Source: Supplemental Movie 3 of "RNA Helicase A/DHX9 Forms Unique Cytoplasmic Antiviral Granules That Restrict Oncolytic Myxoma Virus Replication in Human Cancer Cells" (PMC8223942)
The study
The authors infect human cancer cell lines with myxoma virus, a poxvirus that replicates in the cytoplasm and is being developed as an oncolytic virus, and test what the host protein DHX9 does during infection, partly by knocking it down with siRNA.

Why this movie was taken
It is one of a set comparing infection without siRNA and after each of four individual DHX9 siRNAs. Here human 786-0 renal carcinoma cells were transfected with DHX9 siRNA #2; 48 h later they were infected for 1 h at low dose (MOI 0.01) with vMyx-GFP, then given fresh medium. Green is GFP made by the virus from a synthetic early/late promoter, so it marks cells expressing viral genes; grey is the transmitted-light view of the cell layer. Single panel, EVOS microscope, live imaging begun after 24 h; 25 frames. Frame interval and scale are not stated, and no clock is printed.

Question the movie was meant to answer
In cells treated with this DHX9 siRNA, how do the number, brightness and arrangement of GFP-positive cells behave over time?

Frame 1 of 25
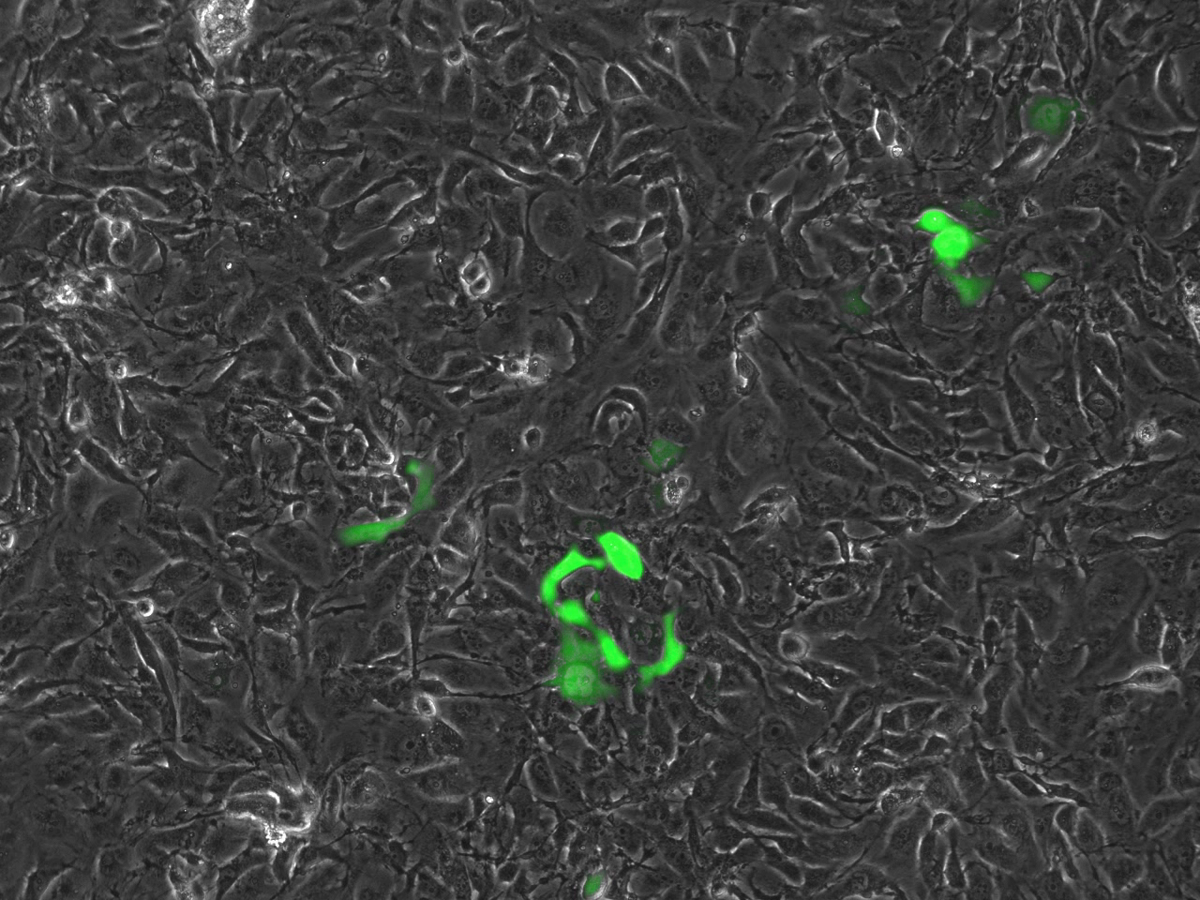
The 786-0 carcinoma cells form a nearly continuous sheet of flattened, spindle-shaped to polygonal cells, in which a few have already become hosts for myxoma virus. Poxviruses carry their own transcription machinery, so early genes are read in the cytoplasm soon after entry. Genome replication and late genes follow in cytoplasmic factories, and new virions then reach neighbours. Because the early/late promoter drives GFP through both phases, brightness reports accumulated viral expression, not virion output. DHX9 is an RNA helicase that sits mainly in the nucleus of uninfected cells; in myxoma-infected human cancer cells it has been reported to move to the cytoplasm and form granules that reduce late viral protein synthesis (PMC10234290). The experiment asks whether lowering it changes viral expression and spread; the knockdown itself cannot be seen here.

About a day after low-dose infection, roughly a dozen cells express GFP, mostly in two foci among unlabelled cells. One focus is an arc of strongly expressing elongated cells beside a dimmer, spread cell; the other has two intense, rounded cells with fainter neighbours. At MOI 0.01 about 1% of cells should be hit initially, so such clustering probably reflects local cell-to-cell spread, with dim cells infected later or expressing weakly, though division of infected cells or chance could contribute. Most of the sheet remains attached and intact.

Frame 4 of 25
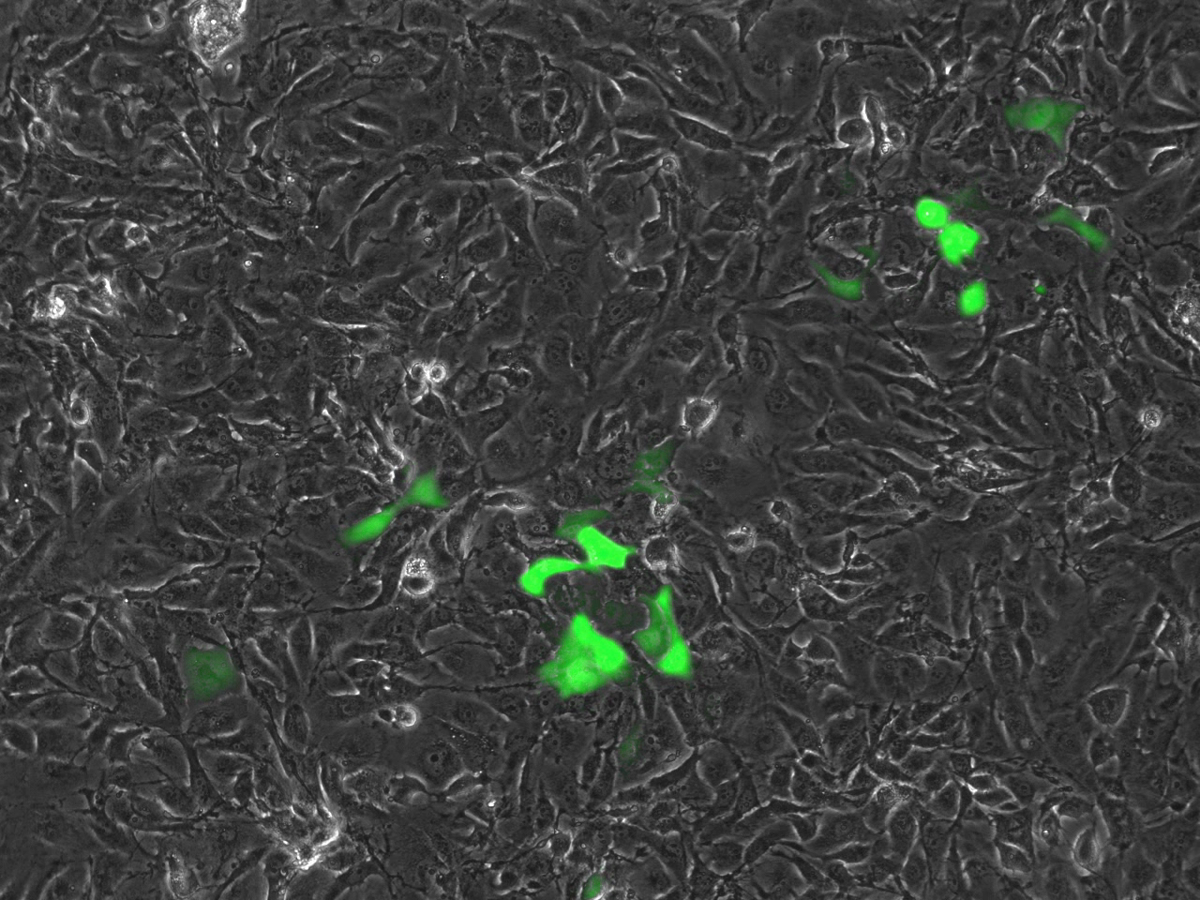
Infection is advancing on two levels: cells already infected keep making viral protein, and new cells around them begin to. Beside the strongly expressing arc, neighbours above it, within it and along its flank go from little or no GFP to weak signal, while the dim spread cell brightens against an elongated, bright partner. This stepwise onset supports the earlier reading of local spread, since division of infected cells would share existing GFP rather than switch on dark neighbours. In the other focus, a faint cell brightens and rounds up, and flanking cells gain signal.

Away from both foci, an isolated flat cell gradually becomes GFP-positive; it may be a slow primary infection or have caught virus released into the medium.

Infected cells remain motile: the arc separates into upper and lower groups as its cells shift and reshape. Some unlabelled cells round up, including a refractile doublet that is probably dividing, so most of the sheet still looks healthy.

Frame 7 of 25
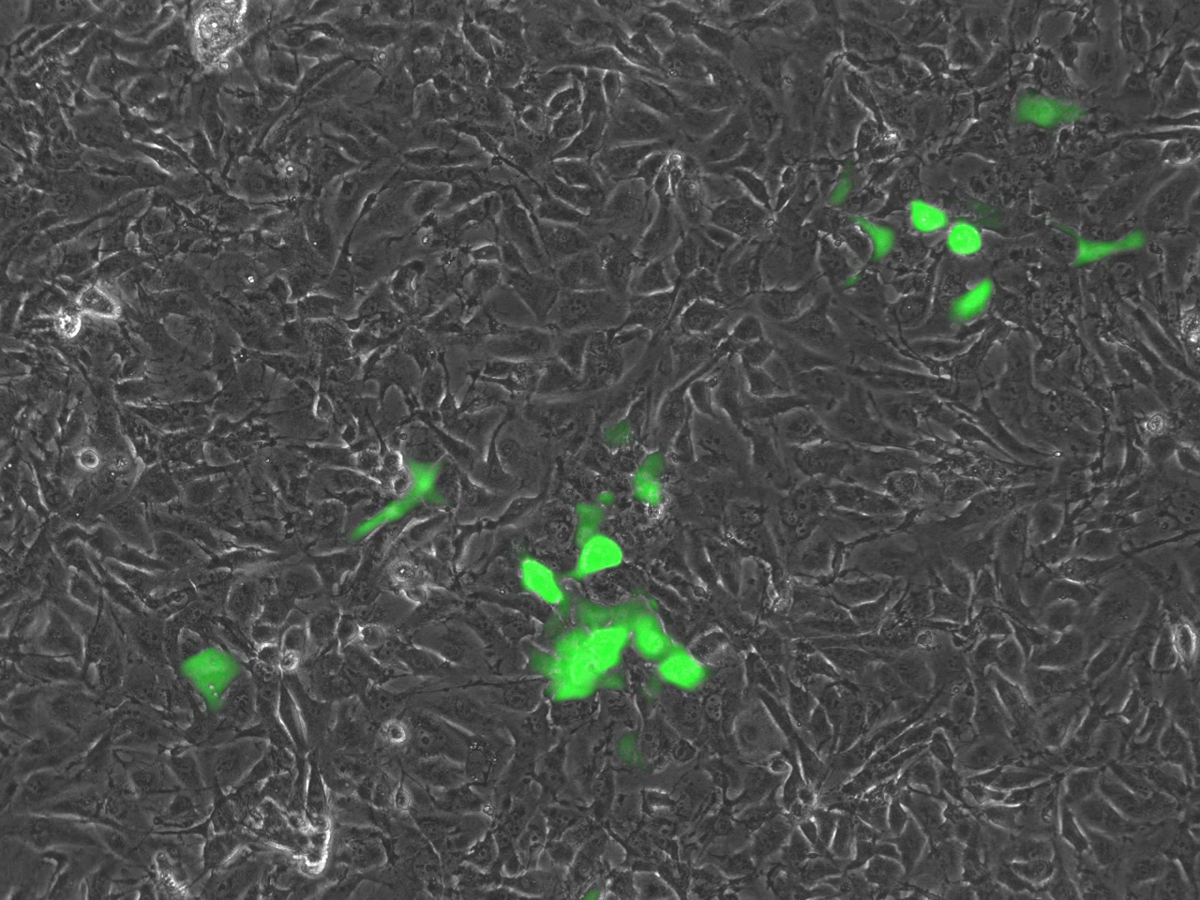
The virus is filling in its existing foci rather than founding distant ones. In the central focus, the barely labelled cells between the upper and lower groups accumulate GFP until signal bridges the large spread cell and its flank partners. Above the arc, weak cells brighten and a faint cell appears slightly farther out. The other focus also recruits: two dim flanking cells strengthen over successive frames. This graded onset fits sequential infection of neighbours, though late expression in cells hit at the start could look similar. The isolated flat cell brightens markedly without any labelled neighbours yet, as expected if viral expression precedes transmission.

The two brightest arc cells draw in their elongated shapes and become compact, probably because infection remodels their actin and adhesions. They remain strongly GFP-positive, so there is no sign that they have lysed. Elsewhere, an infected cell stretches out and migrates, while the unlabelled refractile doublet is no longer rounded, consistent with daughters re-spreading after division.

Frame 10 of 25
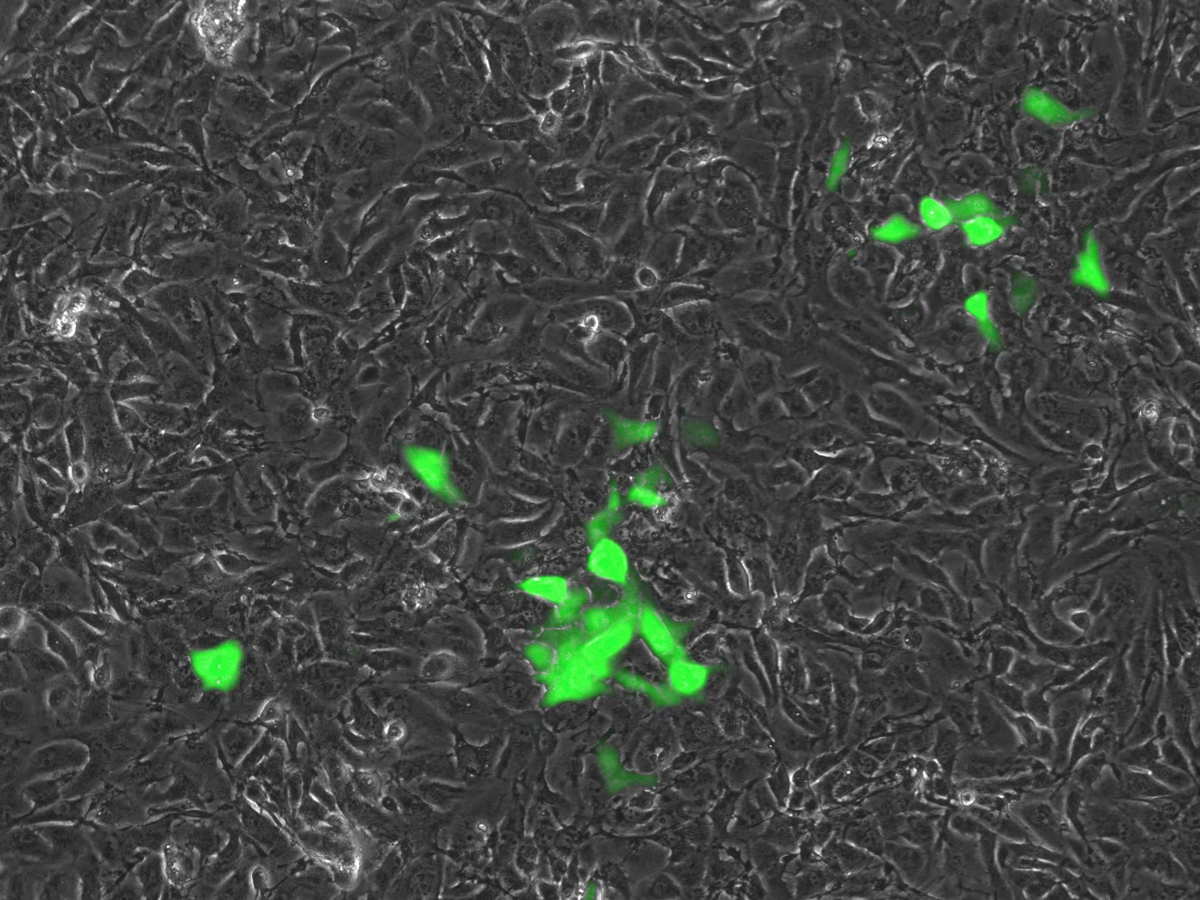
The virus is now pushing both foci outward as well as filling them in, with cells at several stages of infection side by side. In the central focus, the faint cells above and below the cluster strengthen, a new weakly expressing cell appears farther out beyond the upper one, and another strand of signal joins the spread cell to its compact flank partner. In the other focus, the cell beside the intense pair becomes strongly GFP-positive, and two dim cells appear nearby. This mixture fits a continuing relay of virus from cell to cell, probably by enveloped virions at the cell surface. Proximity does not bring immediate expression: a dark cell remains largely enclosed by infected neighbours.

Infection has not frozen the cytoskeleton. The migrating cell withdraws its long process, apparently leaving a small GFP-bearing remnant, while another rounds up and then re-spreads. The isolated flat cell brightens and contracts, still without labelled neighbours. No strongly expressing cell clearly loses GFP, so lysis is not evident.

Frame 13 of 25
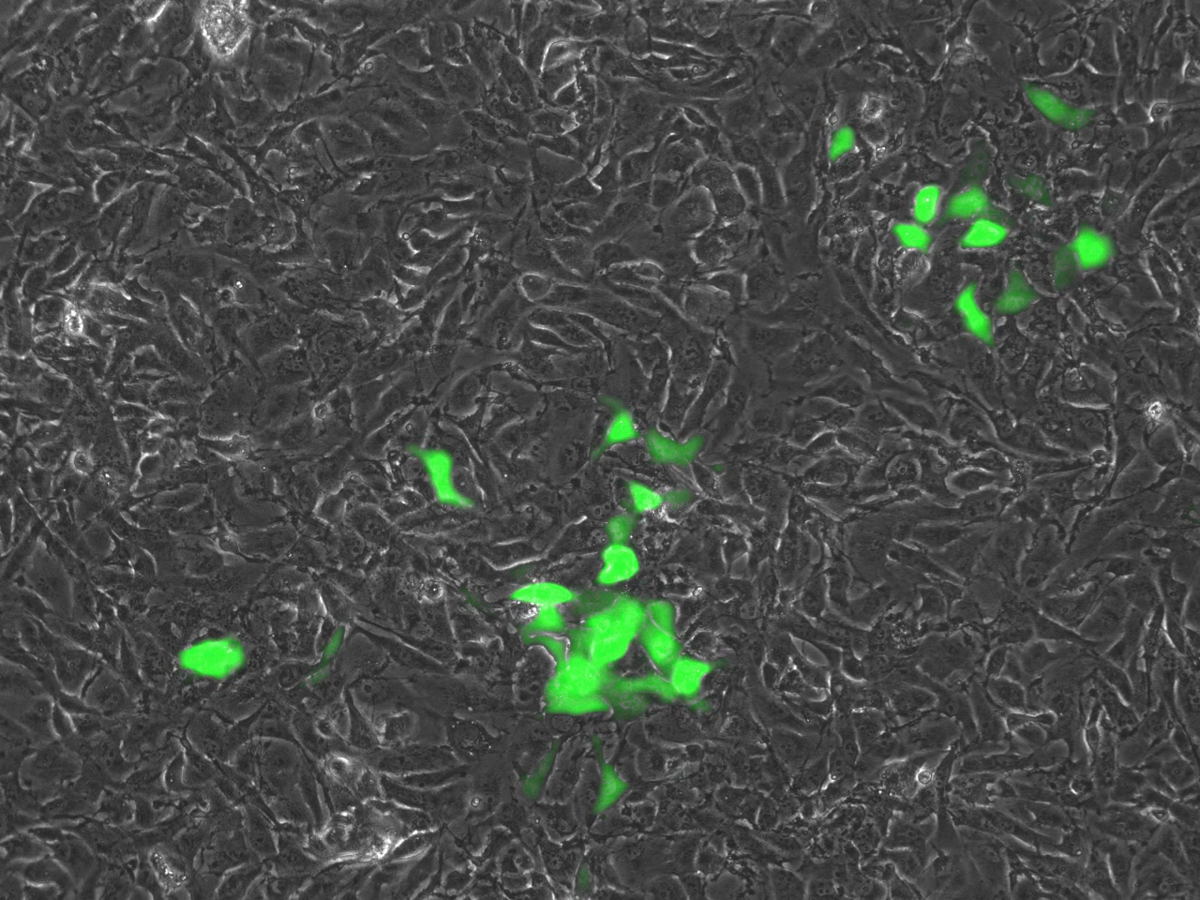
Infection keeps relaying outward, and the isolated infected cell may now have passed on virus. Between it and the central focus, a dark cell turns faintly GFP-positive, first as a rounded patch and then as a spindle. Because this cell lies a short distance away rather than in contact, released virions or brief earlier contact are plausible, and the central focus could also be the source. Below that focus, a second weak spindle cell appears beside the outlying infected cell, while the most distant upper cell strengthens. The other focus gains faint signal beside its outermost flank cell and above its core.

Cells already committed to viral expression keep remodelling. Several in the second focus shorten and pull apart, and the outermost triangular cell becomes compact, consistent with weakened adhesion and altered actin. The migrating cell, by contrast, still extends processes at both ends. Strong GFP persists, and most of the surrounding sheet remains attached and dark, so spread is still incremental.

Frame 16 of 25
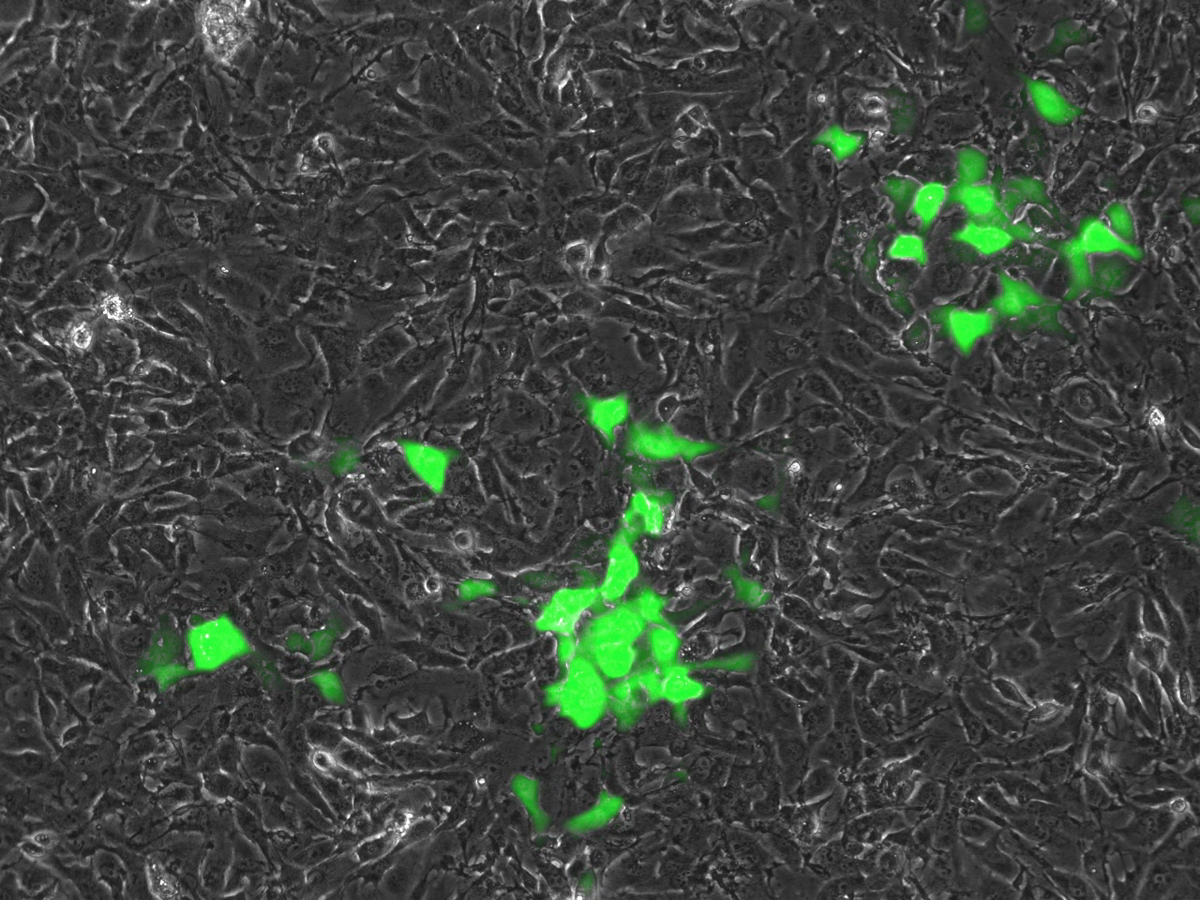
The virus has entered a broader round of spread, with more than a dozen cells newly starting weak GFP expression around nearly every established source. The isolated infected cell now has dim GFP-positive neighbours on both sides, and the faint spindle cell toward the central focus brightens beside another new host. This strengthens the case that the isolated cell has become a source. Its long solitary phase followed by several dim neighbours fits a delay for genome replication, late expression and virion assembly before transmission.

The central focus recruits cells along both flanks, while the second gains a patchy rim of weak expressors and a few more distant ones. A dim cell also appears beyond the migrating cell, which has shortened into a triangle. Weak cells far from both foci, at the edge of view, could reflect released virus or an unseen focus. The strongest expressors retain GFP, so spread still does not appear to require visible lysis.

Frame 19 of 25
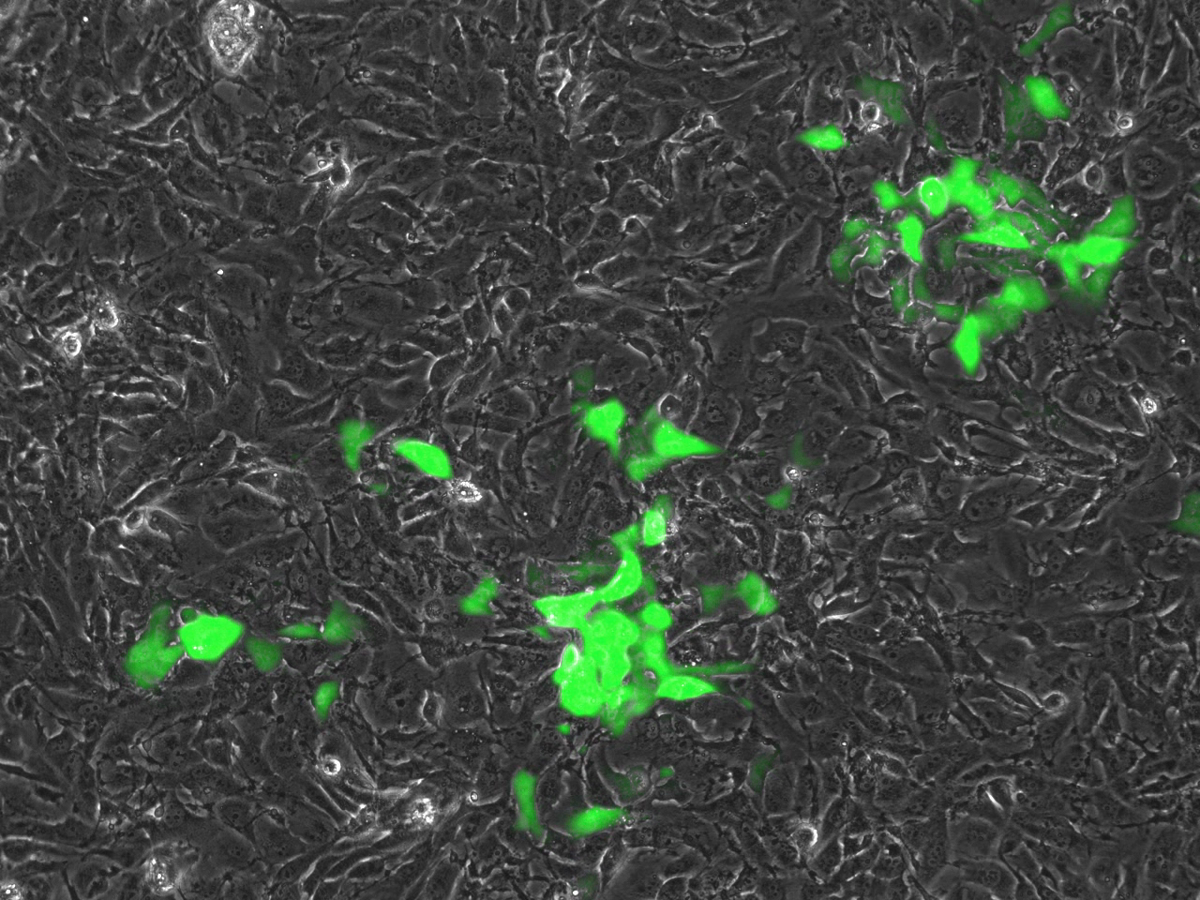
The virus is mainly maturing the hosts it recruited in the last round, while fewer new cells begin weak expression. The isolated cell's closest neighbour brightens steadily, as do the cells flanking the central focus and the one beyond the migrating cell, so their earlier faint signal marked progressing infections. A dim cell fills in beneath the upper pair, and faint new hosts appear above that pair and below and beside the focus. A burst of recruitment followed by maturation is what loosely synchronised rounds would produce, each delayed by replication and virion assembly. One such alternation cannot establish them, because cells entered at different times and faint recruits inside the crowded foci are hard to separate.

In the second focus, rim cells strengthen around a patchy, still partly dark interior, so some enclosed cells are late to express, poorly permissive or perhaps uninfected. One strong expressor there has rounded up. In the central focus, cells stretch and gaps open between them, probably through weakened adhesion and altered contractility. The brightest cells keep their GFP, so widespread lysis is still not evident, and most of the sheet remains dark and attached.

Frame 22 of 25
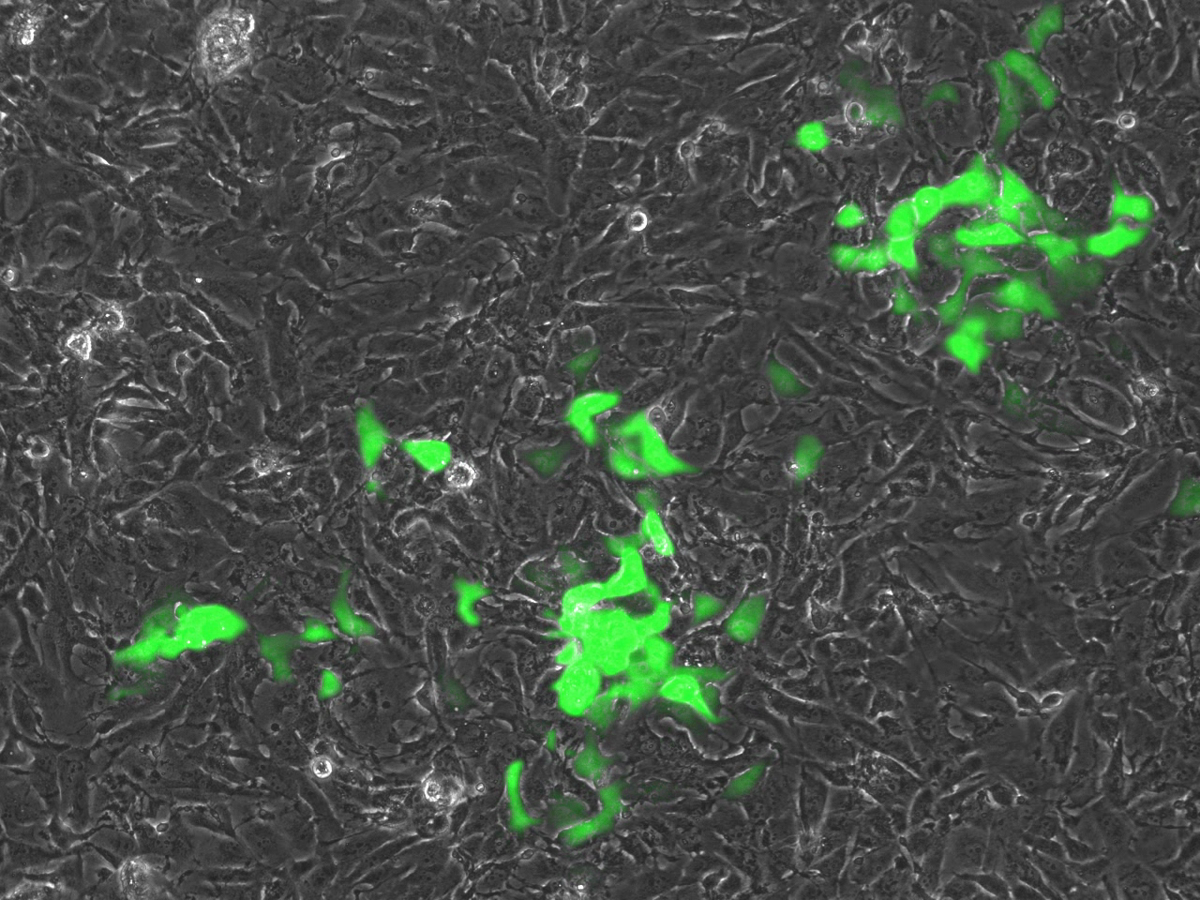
The virus is recruiting another set of hosts while infections already under way mature. Weak GFP appears in cells above, beside and below the central focus, in cells between the two foci, and below the second focus. Most of them persist, so they are probably real late entrants. The whole field is dimmer and hazier at the first and last steps and sharper between them, however, so focus or exposure exaggerates the sudden gain, and its size does not measure a pulse of infection.

The second focus's upper rim joins into an almost continuous, strongly expressing arc, yet a cell-sized interior patch stays dark, so contact still does not guarantee expression. At its outer end, bright cells bend away and the link to the core dims, while an outlying infected cell rounds up, as expected if adhesion is weakening. The long-isolated cell now lies against a strongly expressing neighbour, forming a small focus of its own. The foci remain brightly labelled, without clear lysis.

